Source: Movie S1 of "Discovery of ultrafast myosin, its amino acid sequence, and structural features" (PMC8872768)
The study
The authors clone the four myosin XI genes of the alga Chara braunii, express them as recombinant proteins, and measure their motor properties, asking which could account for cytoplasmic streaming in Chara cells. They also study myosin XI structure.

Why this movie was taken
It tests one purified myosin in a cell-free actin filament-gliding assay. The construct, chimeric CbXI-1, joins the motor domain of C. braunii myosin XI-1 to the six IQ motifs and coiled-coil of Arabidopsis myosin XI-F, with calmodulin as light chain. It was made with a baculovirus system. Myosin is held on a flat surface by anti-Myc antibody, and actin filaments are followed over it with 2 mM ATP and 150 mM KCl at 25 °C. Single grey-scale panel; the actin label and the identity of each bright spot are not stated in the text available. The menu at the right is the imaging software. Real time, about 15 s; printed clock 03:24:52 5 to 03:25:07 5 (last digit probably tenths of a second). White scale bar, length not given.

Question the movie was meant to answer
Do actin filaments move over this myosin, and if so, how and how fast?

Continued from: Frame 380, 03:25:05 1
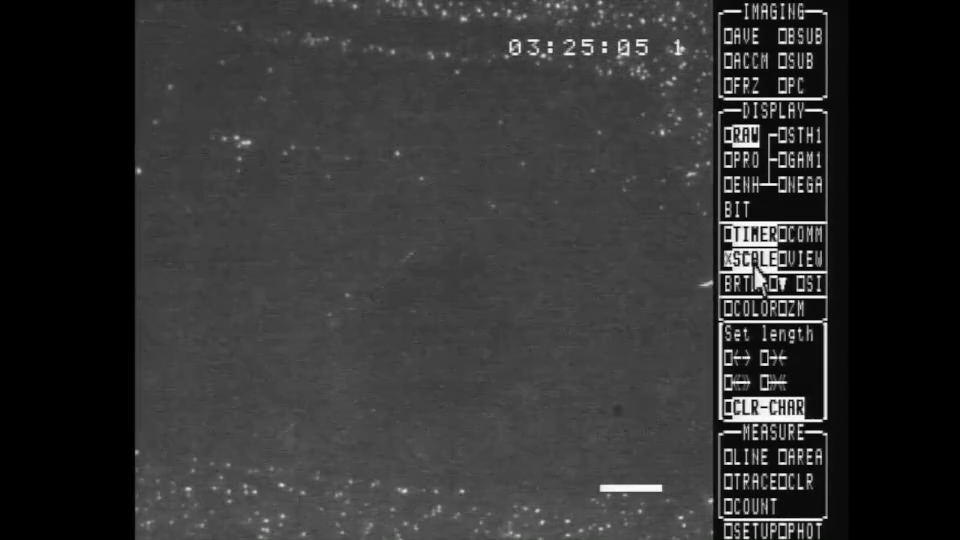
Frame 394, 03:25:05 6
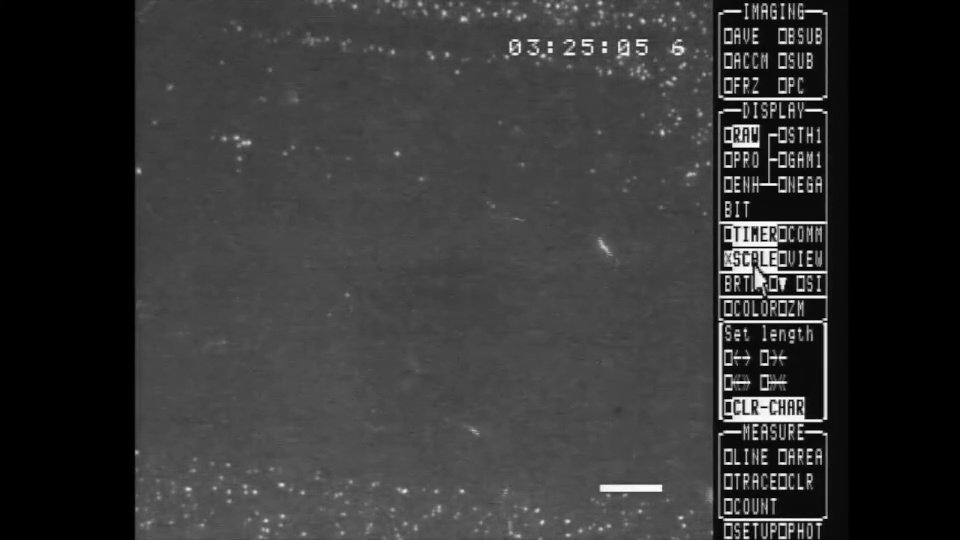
The CbXI-1 heads drive three actin filaments that can be followed almost continuously, one of them restarting after a hold. The blurred object inside the lower margin stays put until it has waited nearly 0.4 s. It then sharpens, lengthens and glides off, rising, hooking right and turning downward at about 4.7 lengths per second. Heads probably regained their grip as it settled back onto the surface, and whatever held it let go.

The bright filament from the right margin travels inward about 1.65 scale-bar lengths with no visible pause. The dim one arches over and heads the opposite way, covering about two lengths in just under 0.5 s. All three run at roughly four to 4.7 lengths per second.

Nearly equal speeds on opposing headings rule out flow as the cause and fit a pace set by how soon each head detaches. The bright filament arches as its front dips, then swings upward with the body following, while heads behind keep pulling. The return of moving filaments to the bare centre argues against motor rundown.

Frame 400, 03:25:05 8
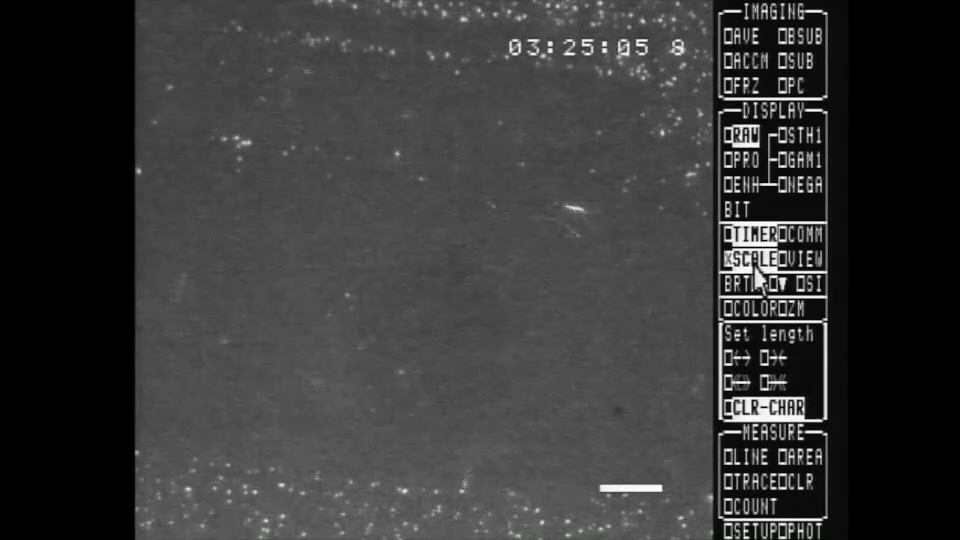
The CbXI-1 heads now pull two actin filaments past each other on opposing headings over the same patch of surface. The bright filament right of centre keeps rising, then its front bends sharply inward and the body follows round the same curve. The dim one slides beneath it the other way, less than half a scale-bar length apart at the end. Flow could hardly do this. Neighbouring heads evidently serve either direction, so they probably swivel on their tethers to match each filament's polarity.

The bright filament covers about 0.8 bar lengths in 0.2 s, the dim one perhaps slightly more: about four to five lengths per second, with no clear slowing through the turn. If the bar is 10 µm, bending such a short filament this much costs only about thermal energy, so a wandering tip could steer it.

Below and to the right of the fixed central spots, a diffuse smudge condenses into a compact spot that then stays still. Something fluorescent, perhaps an actin fragment, has landed and stuck without gliding.

The third filament continues down to the lower stuck spots at about four lengths per second. It fades as it reaches them, so I cannot tell whether it continues or lets go.

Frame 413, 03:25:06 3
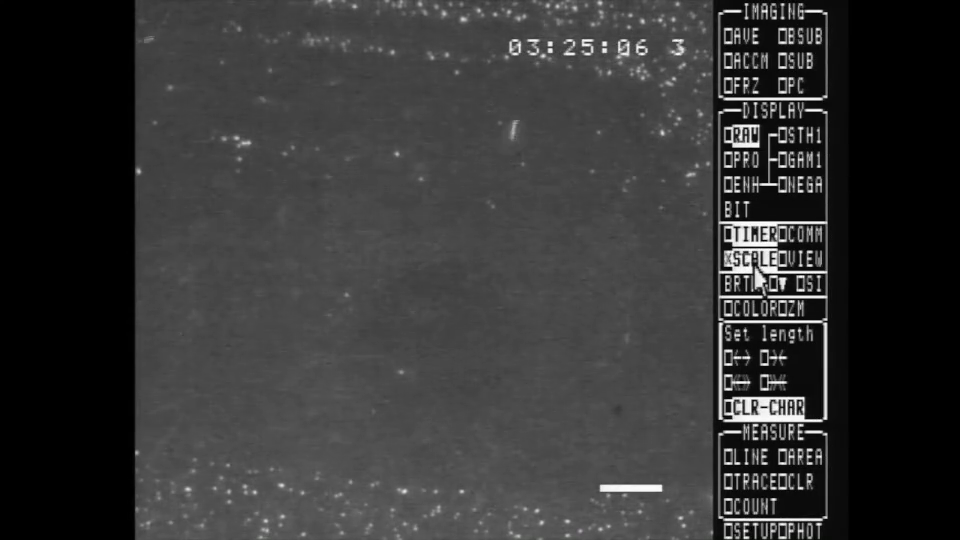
The CbXI-1 heads keep pulling the same two actin filaments away from each other, both still turning without slowing. The bright one bends from inward to upward and finally a little outward, covering about 1.8 scale-bar lengths in roughly 0.45 s, with nearly even steps: about four lengths per second. The dim one runs down toward the lower right for about two lengths, close to 4.5 per second, though it nearly fades midway. Its slight lead is within my measuring error, so the two support a common pace.

The bright filament's turn is clockwise, opposite in sense to its sharp bend just before, while the dim one also keeps veering clockwise. The single reversed bend rules out a surface track or a motor pull that always turns actin one way. It does not rule out a bias, since most filaments so far have turned clockwise overall. Random tip bending added to a weak sideways push would give this mixture.

The newly landed spot stays fixed and bright. The third filament is no longer visible among the lower stuck spots, so its fate is unresolved. A faint new streak at the upper left margin may be arriving actin, but I cannot see it move.

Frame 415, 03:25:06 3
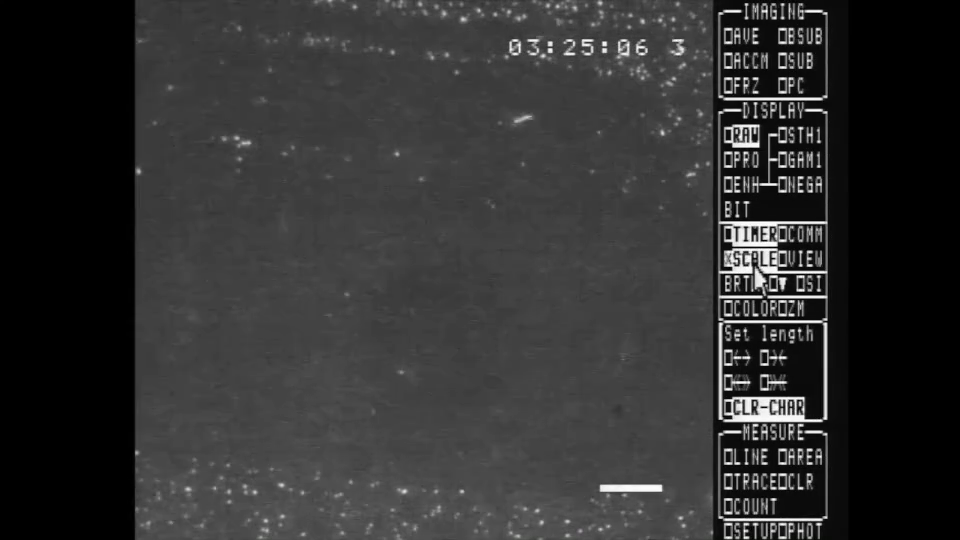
The CbXI-1 heads swing the bright actin filament through a sharp clockwise turn, roughly 50° in under 0.1 s, while still moving it forward. Its front deflects outward first, leaving the filament briefly bent, and the rear then draws round into line, as expected when heads along the body keep pushing it after a leading tip that has been caught on a new heading. The front advances about 0.25 to 0.3 scale-bar lengths, near the established four per second, so the turn costs little speed.

If the bar is 10 µm, a bend concentrated within about a micrometre would cost several times thermal energy. My earlier thermal estimate may therefore be too low for such tight turns: motor pushing on a briefly held tip may help bend the filament, although blur could exaggerate the kink.

The dim filament continues downward by about 0.3 length, also near the common pace. The faint upper-left streak has vanished; leaving view is possible, so its arrival is unconfirmed.

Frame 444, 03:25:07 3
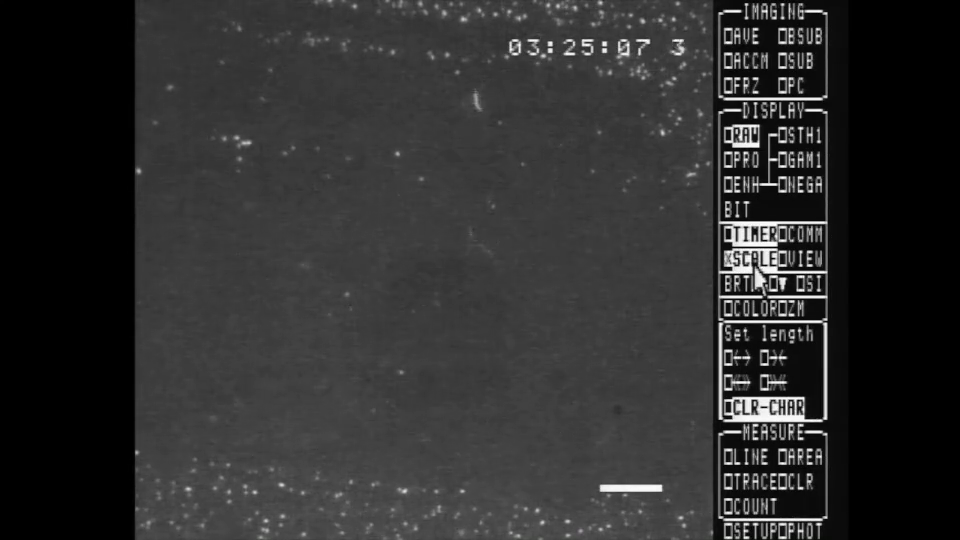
The CbXI-1 heads drive the bright actin filament through almost a full clockwise loop without losing grip or visibly stalling. It heads down away from the upper margin, reverses within about one scale-bar length, then runs back up beyond its starting height. The path totals about 3.7 lengths in roughly 0.95 s, near four per second. The one shorter step falls at the tightest bend, where straight-line distance underestimates the path, so slowing is not shown. Heads along the body probably sustain the pull while the tip finds each new heading.

The dim filament curves the same way. From its downward run right of centre it turns inward and then up through the centre, so the faint filament now rising there is the same one, still near four lengths per second. Two well-separated filaments turning clockwise together favour a slight sideways push by the heads. The motor domain of *Chara corallina* myosin XI does this, with the leading tip setting the curve (PMC12867714), and some class I myosins also turn actin one way. Chance and shared surface effects are not excluded by two filaments.

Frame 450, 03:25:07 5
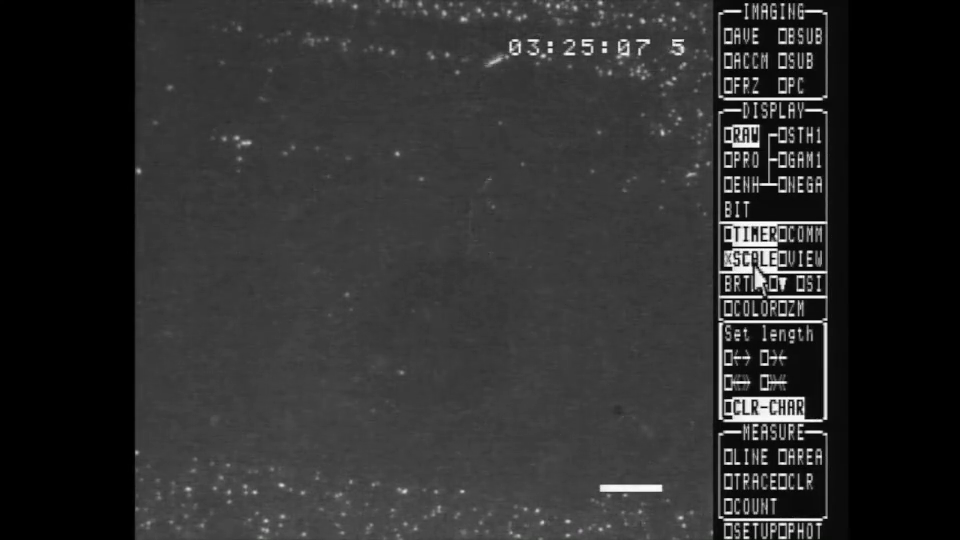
The CbXI-1 heads are still driving actin at full pace as the movie ends. The bright filament glides up to the spotted upper margin and swings clockwise by roughly 60 to 70°, covering about 0.75 scale-bar lengths in 0.2 s, just under four per second. The dim filament rising through the centre keeps gliding too. Its tip rises and bends to the right, covering about 0.9 length, or 4.5 per second. Its bent rear is drawn round into line behind the tip, as expected if heads along the body pull it along the path the tip has set.

This turn is also clockwise, as most have been through the whole movie. A handed bias in the heads' push is therefore probable, although it is weak enough for single filaments to bend the other way, and I cannot tell whether the image is seen from the motor side.

The movie therefore shows fast gliding without visible rundown, interrupted only by brief local holds. The absolute speed still depends on the unstated bar length.

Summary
Antibody-anchored CbXI-1 heads bind actin, stroke and release under ATP, so free filaments slide over the surface. In living *Chara* the geometry is reversed: myosin on organelles moves along fixed actin. Gliding is evident by 03:24:54 4 and recurs on many headings to the end at 03:25:07 5. Followed frame by frame, filaments cover about four scale-bar lengths per second (3.9 ± 0.4 over 54 stretches), early and late alike, through sharp turns and complete loops. The heads therefore show no visible rundown over 15 s. Gliding is sometimes interrupted. A filament is held for about 0.3 s near 03:25:00 5, and another for nearly 0.4 s until 03:25:05 3, before each resumes. One stops near 03:25:02 5 and dims into a smudge, probably detaching, as 150 mM KCl would favour. Another sharpens out of a smudge near 03:24:59 3 and glides away, probably a capture from solution. The bare centre around 03:25:04 9 reflects few filaments and a brighter background; those present keep moving. Compact spots otherwise stay fixed, apart from a slight shift on refocusing, which rules out stage drift as the cause of gliding.

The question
The movie answers clearly that actin moves over this myosin, and partly how fast. Filaments glide along their own axes, their bodies following their tips round curves, smoothly except for the brief holds. Opposing headings at 03:25:00 1 and 03:25:05 8 rule out uniform flow. Speed is about four scale-bar lengths per second. The bar length is unstated: 10 µm would give about 40 µm/s and 20 µm about 80 µm/s, so the movie alone cannot fix it. Filament polarity is unmarked, so direction is untested, and without a no-ATP control or the other three myosins, neither ATP dependence nor their ranking is shown.

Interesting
1. Most turns are clockwise throughout: 44 of 53 curved stretches, though some belong to the same filament. One filament, traced for nearly 7 s with a short out-of-focus stretch, makes more than four clockwise circuits. The *Chara corallina* myosin XI motor domain also turns actin clockwise, seen from the motor side, while *C. braunii* XI-3 does so much less (PMC12867714). Confidence is high for the bias in this image, moderate that the motor causes it, because the viewing side is unknown. Test: score curvature for hundreds of filaments with the viewing side known, at several motor densities.

2. Bright and dim filaments glide at nearly equal speeds (3.8 and 4.0 lengths per second). If dim ones are shorter, few heads suffice, and detachment rate probably sets the pace. Confidence is moderate for the similar speeds, low for the cause, because blur affects brightness. Test: plot speed against length measured with short exposures, and vary ATP, ADP and motor density.

3. Some actin is held briefly, and compact spots are held throughout; one spot even lands near 03:25:05 7 and never glides. Damaged heads that cannot release actin, or sticky surface, could do both. Confidence is high that the holds are real, low on their cause. Test: compare surfaces without myosin, and remove inactive heads by sedimenting the myosin with actin and ATP beforehand, an established step for muscle myosin (PMC6494787).

